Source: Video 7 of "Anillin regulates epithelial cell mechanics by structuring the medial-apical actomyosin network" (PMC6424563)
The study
The authors use the animal cap epithelium of living gastrula-stage Xenopus laevis embryos. They change the level of anillin, a protein that binds actin and myosin, and examine the actomyosin network and the mechanics of the cells with live imaging, laser cutting and drugs.

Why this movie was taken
It belongs to the drug experiments. Jasplakinolide, a compound that stabilises actin filaments, was added to the imaging chamber during filming (100 µl of 20 µM solution), at time 0 s. No change in anillin level is stated for this embryo. The single greyscale panel shows Lifeact-RFP, a probe for F-actin, by confocal microscopy in a surface view of the epithelial cells; the bright outlines are at cell–cell junctions, and the area inside each outline is the medial-apical surface. The printed clock runs from -54.2 s to 482.6 s, with about 100 distinct frames, so roughly 5.4 s apart. Scale bar 10 µm.

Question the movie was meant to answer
Does F-actin at the apical surface or at the junctions change after the drug is added, and if so how, where and when?

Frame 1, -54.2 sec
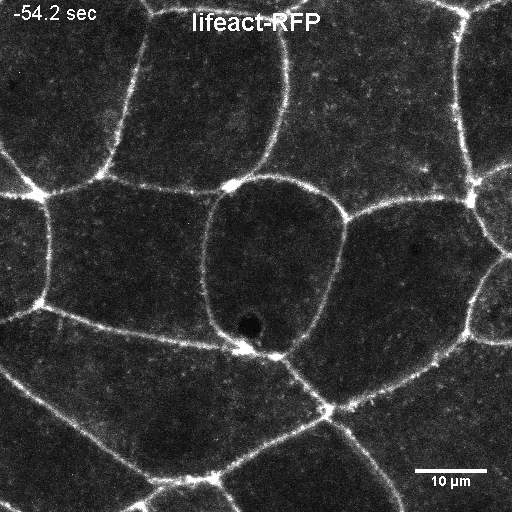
This is the animal cap of a *Xenopus* gastrula, an epithelial sheet whose cells pull on one another through actin and myosin. Each cell carries two linked apical networks: an F-actin belt along its cell–cell junctions, coupled to neighbours through adhesion complexes, and a thinner medial-apical cortex spanning the surface inside that belt. In epithelia generally, myosin II pulls on these filaments while constant assembly, severing and disassembly let the networks remodel and dissipate stress. Jasplakinolide will slow filament disassembly and can also promote assembly, so it tests how much the amount and arrangement of F-actin depend on turnover.

The tissue is still untreated, 54 s before drug addition, and serves as the baseline. Lifeact-RFP reports F-actin concentrated in continuous junctional belts and densest at several vertices, where belts from three or more cells meet and tension is probably focused. The medial-apical surfaces hold only a dim haze with scattered puncta, slightly richer in some cells than in others, and no obvious cables. Several junctions bow, notably around the rounded central cell, which suggests uneven forces between neighbours, though a still frame cannot measure tension. The round, F-actin-poor void in that cell may be a vacuole or other large compartment.

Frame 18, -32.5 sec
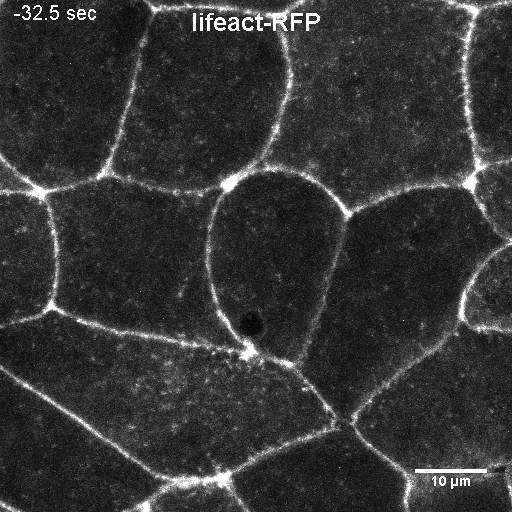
Even without drug, the epithelium is remodelling: the clock is still 32 s before jasplakinolide. Below and to the right of the rounded central cell, the F-actin-rich point where four cells met dims by about -43 s, then opens into two vertices roughly 2 µm apart. Their arrangement suggests the start of a neighbour exchange, with the cells above and below the gap gaining contact. The weak Lifeact between the vertices could mean a young, actin-poor junction, but local separation or a contact slightly out of focus would look similar.

The large cell left of this site gains patchy medial-apical F-actin from about -43 s, resembling the transient cortical pulses known from other epithelia. Its pull may help move the vertex, though timing alone cannot show that. The central cell tapers as its right junction straightens and dims, consistent with shifting forces. So the untreated baseline already includes local medial rises and junction changes, and any drug effect must exceed these.

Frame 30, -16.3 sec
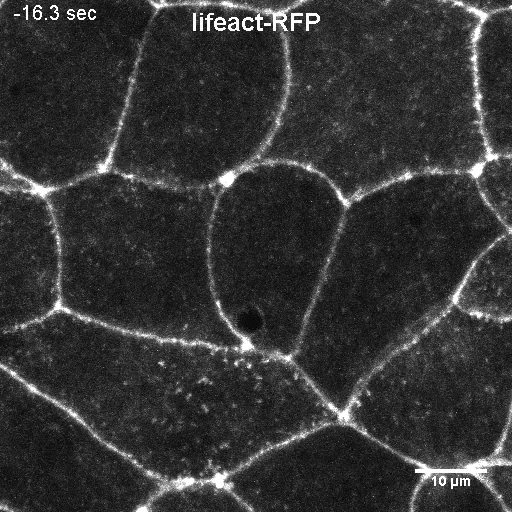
The untreated epithelium closes the gap between the two vertices instead of completing a neighbour exchange: they meet by about -27 s, and by -16 s the reunited four-cell point is strongly F-actin-rich. This weakens my earlier reading of a young junction. Either a brief opening was reversed, perhaps by actomyosin recruited to the vertex, or the contact dipped out of the focal plane and returned. The junction running from it toward the right also gains a soft band on one side, as a sloping contact would, so tilt or focus probably contributes.

In the large cell to its left, medial-apical F-actin changes from a patchy haze into discrete puncta, clear by -27 s and still present at -16 s. These may be actin clusters left as a cortical pulse fades, or small surface protrusions entering focus. Most neighbours stay dim medially and junctional belts remain continuous, so this reorganisation is local and precedes jasplakinolide.

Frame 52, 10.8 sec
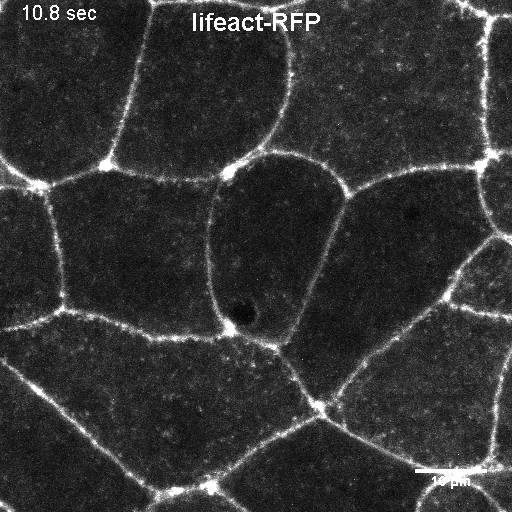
The epithelium shows no tissue-wide F-actin response in the first 10.8 s after jasplakinolide is added. That is expected if the drug must still mix into the chamber, enter cells and bind filaments. Junctional belts stay continuous and vertices F-actin-rich, while medial-apical surfaces mostly remain dim. The brief medial loss and blurred junctions at -5.4 s largely recover by 0 s, and the central cell's dark void fades and returns with them, so they probably reflect a focus disturbance as drug was added. One cell does change: the lower-right neighbour's medial haze rises by about 15% by 5 to 11 s. The large cell had a rise of the same size before the drug, so an ordinary pulse explains it.

The large cell left of the four-cell vertex loses its prominent medial puncta, leaving fainter speckle, while that vertex moves about 3 µm toward it. The cell shortens along its long axis, consistent with contraction following its earlier actin rise, though pulling or pushing by neighbours could do the same. The movement is steady from -16 s, so the drug did not start it. The soft band along the vertex's rightward junction has narrowed to a sharper line, supporting tilt or focus over a change in the belt.

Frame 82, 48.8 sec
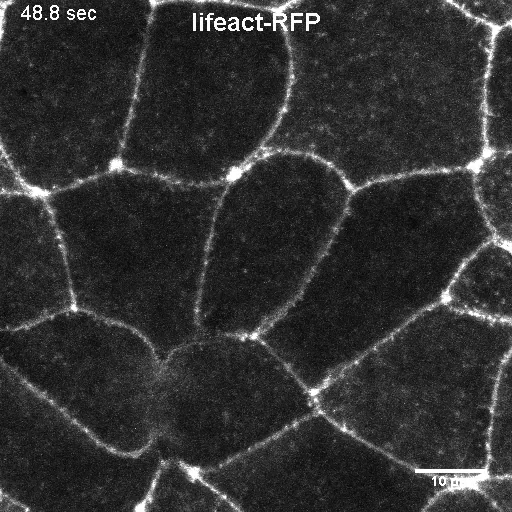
The large cell left of the four-cell vertex has probably begun cytokinesis. Between 38 and 48.8 s its opposite junctions fold inward at mid-cell, narrowing it from about 21 to 12 µm, with a diffuse F-actin band between the two notches, as expected of an actomyosin ring sinking below the focal plane. The neighbours stay attached to the furrow: the cell beneath is drawn to a point, and the lower-left vertex of the central cell is displaced and loses its dense F-actin. The dark void beside that vertex is carried along with it and fades to a small faint spot, as if tilted or pulled below focus. This is fast for cytokinesis, and chromosomes are not labelled, so an abrupt contraction remains possible. I earlier likened this cell's medial actin rise to a cortical pulse; it may instead have been preparation for division.

From about 27 s the four-cell vertex splits again, now along an F-actin-rich edge that brings the left and right cells into contact.

Elsewhere, neither belts nor medial surfaces gain F-actin, so no tissue-wide jasplakinolide effect is evident yet. Belts in fact dim by about a fifth between 27 and 54 s and look broader, so a focus shift with the furrow probably contributes.

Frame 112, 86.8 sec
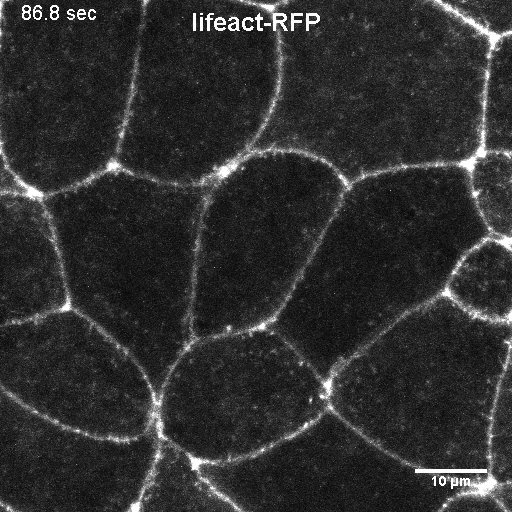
Cytokinesis now looks more likely: the diffuse F-actin band between the notches has sharpened into a dense, continuous interface separating two rounded cells. Its apical span shortens from roughly 10 to 5 µm, far slower than the initial infolding and mostly from the upper notch, so ingression is lopsided. A closing actomyosin ring, with daughter membranes pressed together behind it, would concentrate F-actin this way, although some sharpening may be the interface entering focus. Neighbours follow the furrow as narrow wedges, so adhesion seems to hold under its pull.

The belt where the central cell's lower-left corner meets the right daughter stays faint and disrupted until about 76 s, then is largely continuous by 86.8 s, as it would be if F-actin returned after the strain or the corner came back into focus. A faint dark spot stays just inside this corner, most likely the cell's earlier void, so it need not be damage. The F-actin-rich edge at the former four-cell vertex persists, supporting a lasting neighbour contact.

Puncta appear near the right daughter's far end, but similar ones preceded the drug. Other medial surfaces and belts show no sustained F-actin gain, so no clear jasplakinolide response is visible yet.

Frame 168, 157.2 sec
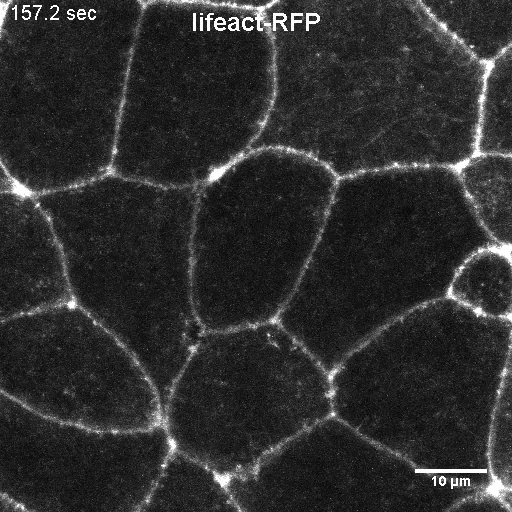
The epithelium shows its first candidate response to jasplakinolide: in the large cell up and right of the central cell, medial-apical haze resolves into fine filaments, faint at about 108 s and clearer by 130 to 157 s. Slower disassembly would let filaments lengthen or bundle, but the change is mostly in this one cell, and normal pulses or focus could contribute. Junctional belts show no uniform gain, although the small cell at the right margin brightens its belt between about 108 and 130 s as its apical outline shrinks, probably by local contraction.

The neighbour exchange is now convincing: the new edge between right daughter and right cell lengthens from about 3 to 5 µm. The daughters' interface shortens further, so cleavage continues slowly. By 97.6 s an F-actin-poor spot becomes clearer at the central cell's lower-left corner, and by 157 s it lies at the vertex itself. It is most likely the void this cell already had before the drug, carried here when the furrow pulled the corner, rather than a new break in the junction. By 157 s the right daughter's lower belt is ragged near its vertex, perhaps from strain or tilt.

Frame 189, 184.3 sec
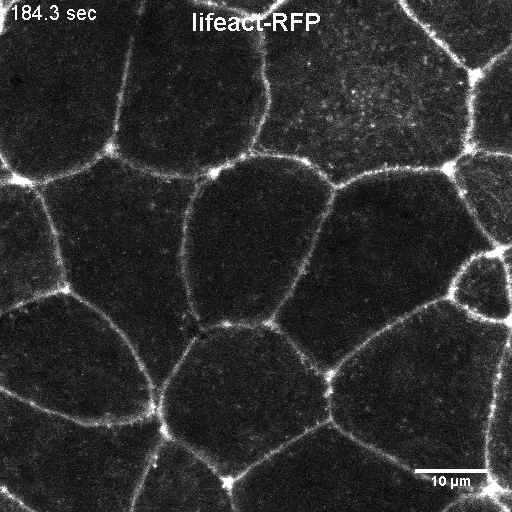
The large cell up and right of the central cell reorganises its medial-apical F-actin and probably contracts. Its fine filaments persist at 163 s, then become less distinct. A patch of puncta appears near mid-cell at 168 s, and haze and puncta spread across the apical surface by 184 s. Its upper-right vertex moves about 2 µm inward and its lower junction bows into it, as a medial actomyosin pull would produce. Slower disassembly could strengthen such clusters, but an ordinary pulse or small protrusions entering focus remain possible; similar puncta preceded the drug.

The triangular cell at the right margin now shows a fine filament mesh, clear from about 173 s. The medial change is therefore no longer confined to one cell, though most neighbours stay dim and belts show no general gain.

The new junction lengthens slightly, and the small dark void stays at the central cell's lower-left vertex. The right daughter's lower belt is sharp again by 163 s, so its raggedness was transient, not lasting damage.

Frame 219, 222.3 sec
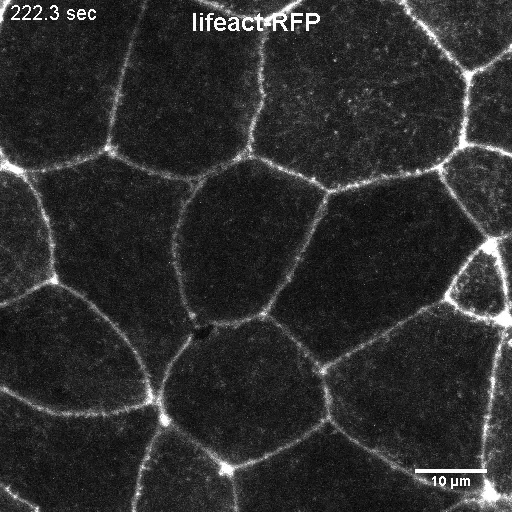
The large cell up and right of the central cell appears to relax as its medial pulse disperses. Its haze resolves into separate puncta and short filaments by 195 to 206 s, and the puncta thin out by 222 s. From about 200 s its bowed lower junctions straighten, and dense F-actin fades at its lower-right vertex and along the central cell's upper belt, as expected if medial pull drops. So jasplakinolide has not locked this cluster in place, although fine filaments remain.

Medial F-actin strengthens elsewhere: the triangular cell keeps its mesh, the left-margin cell gains haze, and the small right-margin cell fills with puncta as its rounded outline becomes triangular, suggesting rising pull at its corners. This spread fits slower filament turnover, but pulses out of phase would look similar. Belts show no general gain.

The dark void at the central cell's lower-left vertex becomes distinct again from about 200 s, now oval, up to about 3 µm long and interrupting the belt. Its length matches the round void seen in this cell before the drug, so it is probably the same structure, now lying where the three cells meet. A vacuole beneath the surface or a body resting on it would exclude Lifeact in this way.

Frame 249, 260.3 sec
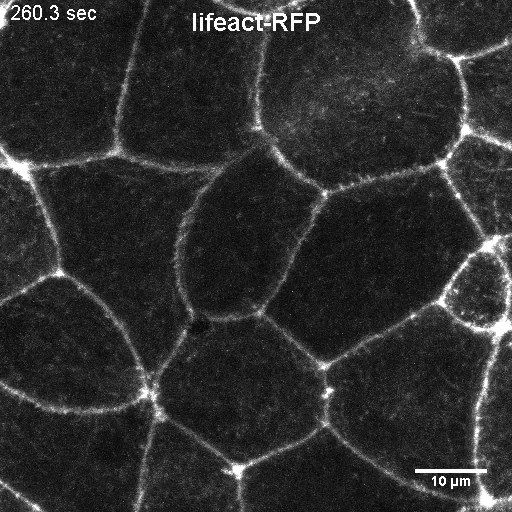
The large cell up and right of the central cell has probably begun cytokinesis, the second such event here. Between 249 and 260 s its opposite edges fold inward and a diffuse F-actin band spans the roughly 25 µm between the notches, much as in the first division. The central cell is drawn to a point at the lower-left notch, where its belt fades, as if strained or pulled below focus. I should revise my candidate drug response: this cell's earlier filaments and puncta may have been preparation for division. If so, its actomyosin can still mount a rapid contraction more than four minutes after jasplakinolide.

The triangular cell, which shows no furrow, develops more distinct long filaments, so it is now better evidence for slower turnover. The small right-margin cell rounds up again, so its triangular pull did not last. The exchanged junction lengthens to about 8 µm and gains a persistent F-actin focus by 239 s, perhaps local reinforcement. Belts show no general gain.

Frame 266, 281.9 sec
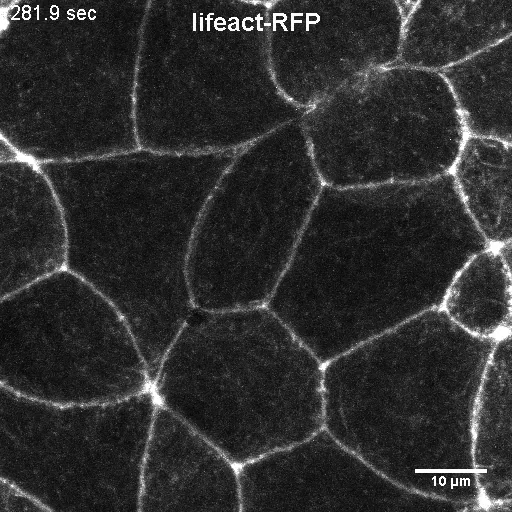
The dividing cell continues to cleave, which strengthens the cytokinesis reading. The span between its notches shortens steadily from about 25 to 12 µm, both sides move in, and the diffuse F-actin band narrows, sharpening first near the upper-right notch. A contractile ring drawing the apical membrane down would do this. Cleavage does not show that filaments are still turning over freely: in isolated fission-yeast rings that have lost turnover, jasplakinolide increased the share that closed fully (PMC5584170). So a ring with partly stabilised actin might close here too, if drug has entered the cell. The early closing is slower than in the first division, which reached 12 µm within about 11 s, but cell differences could explain that as well as the drug.

The central cell stretches toward the furrow, and its junction with the upper-left neighbour lengthens and becomes a clear continuous line by 282 s, so adhesion appears to hold. The first pair's interface compacts to about 3 µm and becomes a dense vertex.

The triangular cell now has curved filaments, consistent with stabilised actin. Yet the small right-margin cell loses medial puncta and the exchanged junction's focus fades, so that focus was not lasting. Belts still show no general gain, and the dark void stays at the central cell's lower-left vertex.

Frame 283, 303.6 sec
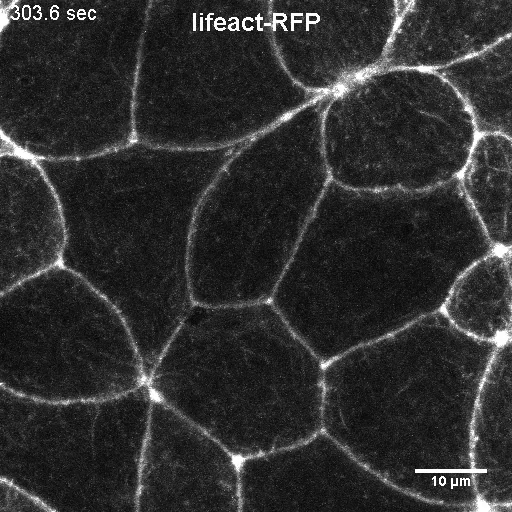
The second dividing cell brings its furrow walls together. Between 282 and 304 s the span between its notches shortens from about 12 to 5 µm, and the diffuse F-actin band condenses into a dense interface, with the lower-left notch brightening early. Fine streaks fan from it into the daughters, probably cortex drawn toward the ring. Onset to this width takes about 55 s, close to the first division's 49 s, so its slower start is largely made up and gives no sign of a drug effect.

The central cell's junction leading to the furrow gains F-actin, clearly by 293 s. Tension may recruit actin there in reinforcement, though the contact rising into focus could also brighten it. Other belts brighten by no more than a few per cent.

The lower daughter keeps a medial filament that was faintly visible before the furrow formed, and it lengthens to about 5 µm. The triangular cell keeps its filaments, and fainter ones appear in the first pair's daughters. This wider spread strengthens the case for slower turnover, but post-division cortical remodelling could contribute.

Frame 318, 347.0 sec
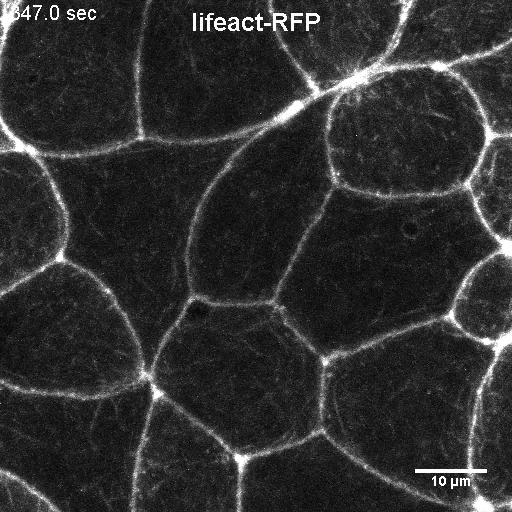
The medial-apical cortex is becoming visibly filamentous in more cells, the broadest change so far. The first pair's right daughter gains fine curved filaments running alongside its belts, clear by 325 to 347 s, and fainter threads appear in several undivided cells. Slower disassembly under jasplakinolide would let such filaments persist, though two nearby divisions or a slightly shallower focus could also reveal them.

The second division's furrow consolidates from a ragged F-actin patch into a smoother, dense contact, with short filaments still fanning into the lower daughter. That daughter's curved filament survives until 347 s but its visible length shrinks to about 3 µm, so it is not fully locked.

Beside the furrow, the central cell's outer junction keeps gaining F-actin, ending in a dense rod by 347 s as its left neighbour's tip advances toward it. Shortening of this contact may be concentrating actin, with or without tension-driven recruitment. Belts elsewhere also begin to gain, typically about 10% over their level at 110 to 270 s. They do so without looking narrower, so sharper focus alone explains this poorly. The dark void persists at the central cell's lower-left vertex.

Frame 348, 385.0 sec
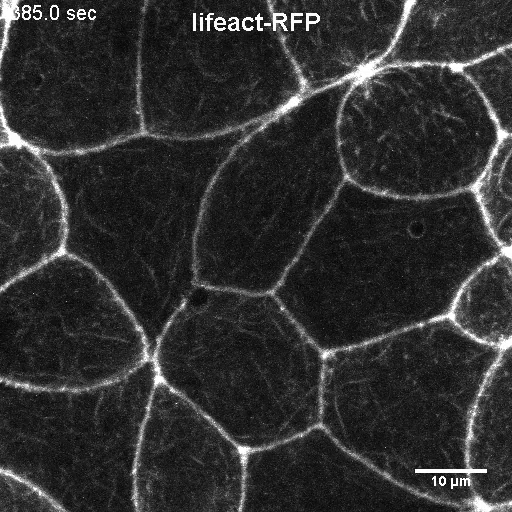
The medial-apical cortex is becoming a more distinctly filamentous network, most strongly in the lower daughter of the second division. Its haze gives way to many short, separate filaments across the apical surface, plentiful by 380 s. The prominent filament stays in place while its visible length goes from about 3 to 5 µm by 363 to 369 s, then it looks broken or beaded by 385 s. Such persistence fits slower disassembly under jasplakinolide, while the length changes suggest continued growth, sliding or small changes in depth. Post-division cortical assembly could add to the effect here, but it explains less well the curved filaments now clearer in the triangular cell, the first pair's daughters and fainter undivided cells.

The second furrow compacts into a dense F-actin focus, with filaments radiating into both daughters, probably cortex gathered by the closing ring. Beside it, the central cell's outer junction shortens as its neighbour's vertex approaches the dense rod, consistent with continued contraction. Belts elsewhere gain too, now about 20% brighter than at 110 to 270 s, while their profile narrows, so slightly sharper focus may add to real F-actin gain. The response is therefore clearest medially but not only medial. The dark void at the central cell's lower-left vertex remains.

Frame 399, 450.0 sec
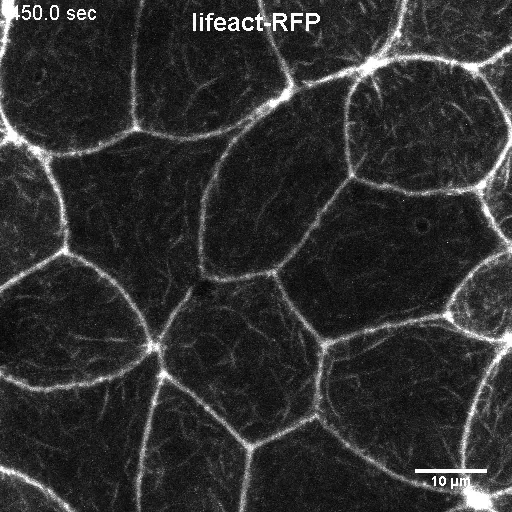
The medial-apical cortex is now filamentous across much of the epithelium, and this is the clearest candidate response to jasplakinolide so far. The first pair's right daughter replaces faint threads with separate curved, sometimes crossing filaments. Longer filaments also become distinct in cells showing no furrow: the central cell, an upper-left neighbour and cells along the right margin. Their appearance in undivided cells makes post-division cortical assembly a weaker general explanation, though it could contribute in the daughters. Filaments roughly double in number between 385 and 450 s while average medial signal does not rise, so existing F-actin is probably being gathered into longer or bundled filaments as disassembly slows. A slight focus change could add clarity.

In the second pair's lower daughter, the prominent filament persists but bends. Stabilised actin evidently still deforms, perhaps as the cell spreads or myosin pulls.

Junctional belts hold the gain they reached by about 370 to 385 s but rise little further, so the junctional change levels off while medial filaments keep increasing. The lower-right vertex brightens more by 450 s, but this is local. At the central cell's lower-left vertex the belt still stops short of the dark void.

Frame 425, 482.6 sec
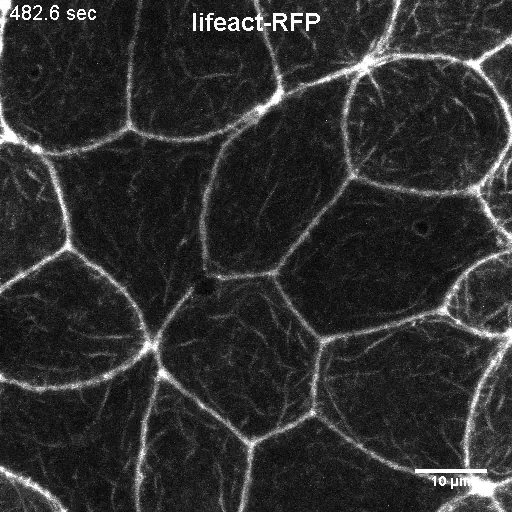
The medial-apical cortex becomes more clearly filamentous through the end of the movie. The first pair's left daughter gains several roughly parallel filaments pointing toward the old furrow, and the small right-margin cell resolves a mesh where puncta and haze had dominated. In the second pair's lower daughter, the curved filament and those reaching in from its vertices stay recognisable for over 30 s, and the central cell's long filament also persists. This durability fits slower disassembly under jasplakinolide, perhaps with bundling. In another movie from this study, cells without extra anillin show haze and puncta rather than long filaments over about 20 minutes, so time alone is an unlikely cause.

Most junctional belts stay about a fifth brighter than at 110 to 270 s, but remain slightly below their level before the drug. Slower disassembly could restore junctional F-actin after the early dimming, though bleaching and focus changes make the size of this gain uncertain. The response is thus gradual: modest at the junctions and much stronger medially, where it is broad only after about six minutes. Two divisions and the lack of a vehicle-treated embryo limit attribution to the drug. The central cell's dark void persists at its vertex.

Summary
The animal cap epithelium balances pull from junctional F-actin belts and the medial-apical cortex, while filament turnover lets both remodel. Before jasplakinolide, the cells already showed local medial changes and a four-cell vertex that opened and closed. After addition at 0 s, a large cell probably began cytokinesis at 38 to 49 s: its edges folded inward, an F-actin band condensed between them, and neighbours stayed largely attached. Nearby, left and right cells made a new contact that lengthened to about 8 µm. Fine medial filaments appeared in one large cell at 108 to 157 s and in a triangular cell by about 173 s. The large cell then probably divided from 249 to 260 s, its furrow narrowing to about 5 µm by 304 s. From about 300 s belts away from the furrow also brightened modestly, and from about 347 s curved filaments spread through daughters and undivided cells. By 482.6 s much of the epithelium had a filamentous medial cortex, probably because filaments disassembled more slowly.

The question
Largely answered for this embryo; attribution to the drug is less certain. Medial-apical F-actin changes from haze and puncta to distinct, persistent filaments: sparse at 108 to 222 s, clearer at 303.6 s, widespread by 450 to 482.6 s. Counted filaments rise from at most 4 to about 30 per 2,000 µm² of medial surface, including in cells with no visible furrow, while average medial signal falls by about 20%, partly perhaps by bleaching. F-actin is therefore rearranged rather than simply added. Junctional belts dim by about a fifth between 27 and 54 s, stay flat to about 270 s, then regain about 20% by 370 to 385 s and level off slightly below their pre-drug level. Eleven of 15 belts followed end at least 18% brighter than at 110 to 245 s. The timing suits slow drug entry. Focus drift, two probable divisions and no vehicle-treated embryo in this movie prevent firm attribution, although cells without extra anillin in another movie of the study form no such long filaments over about 20 minutes.

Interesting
1. Both probable divisions cleave after jasplakinolide, the second four minutes in. Ring constriction may tolerate stabilised filaments, as isolated fission-yeast rings do (PMC5584170), or too little drug had entered. I am confident of furrowing, less of division or drug tolerance. Test: label chromosomes and myosin II, and compare ingression rates across doses and vehicle.

2. A medial F-actin rise of about 15% comes before each furrow, by about 80 s in the first cell and 70 s in the second. It could prepare the cortex for division, or be an ordinary pulse: a lower-right neighbour had a similar rise at 0 to 20 s and never furrowed. I am confident of the rises, unsure of the link. Test: follow Lifeact with a chromosome marker in many untreated cells.

3. Filaments converge on the old furrow vertices in daughters of both divisions (482.6 s). Cortical flow or tension may align stabilised filaments there. I am moderately sure of the pattern, unsure of the cause. Test: measure filament orientation with and without the drug, then laser-cut the vertices or inhibit myosin after cleavage.

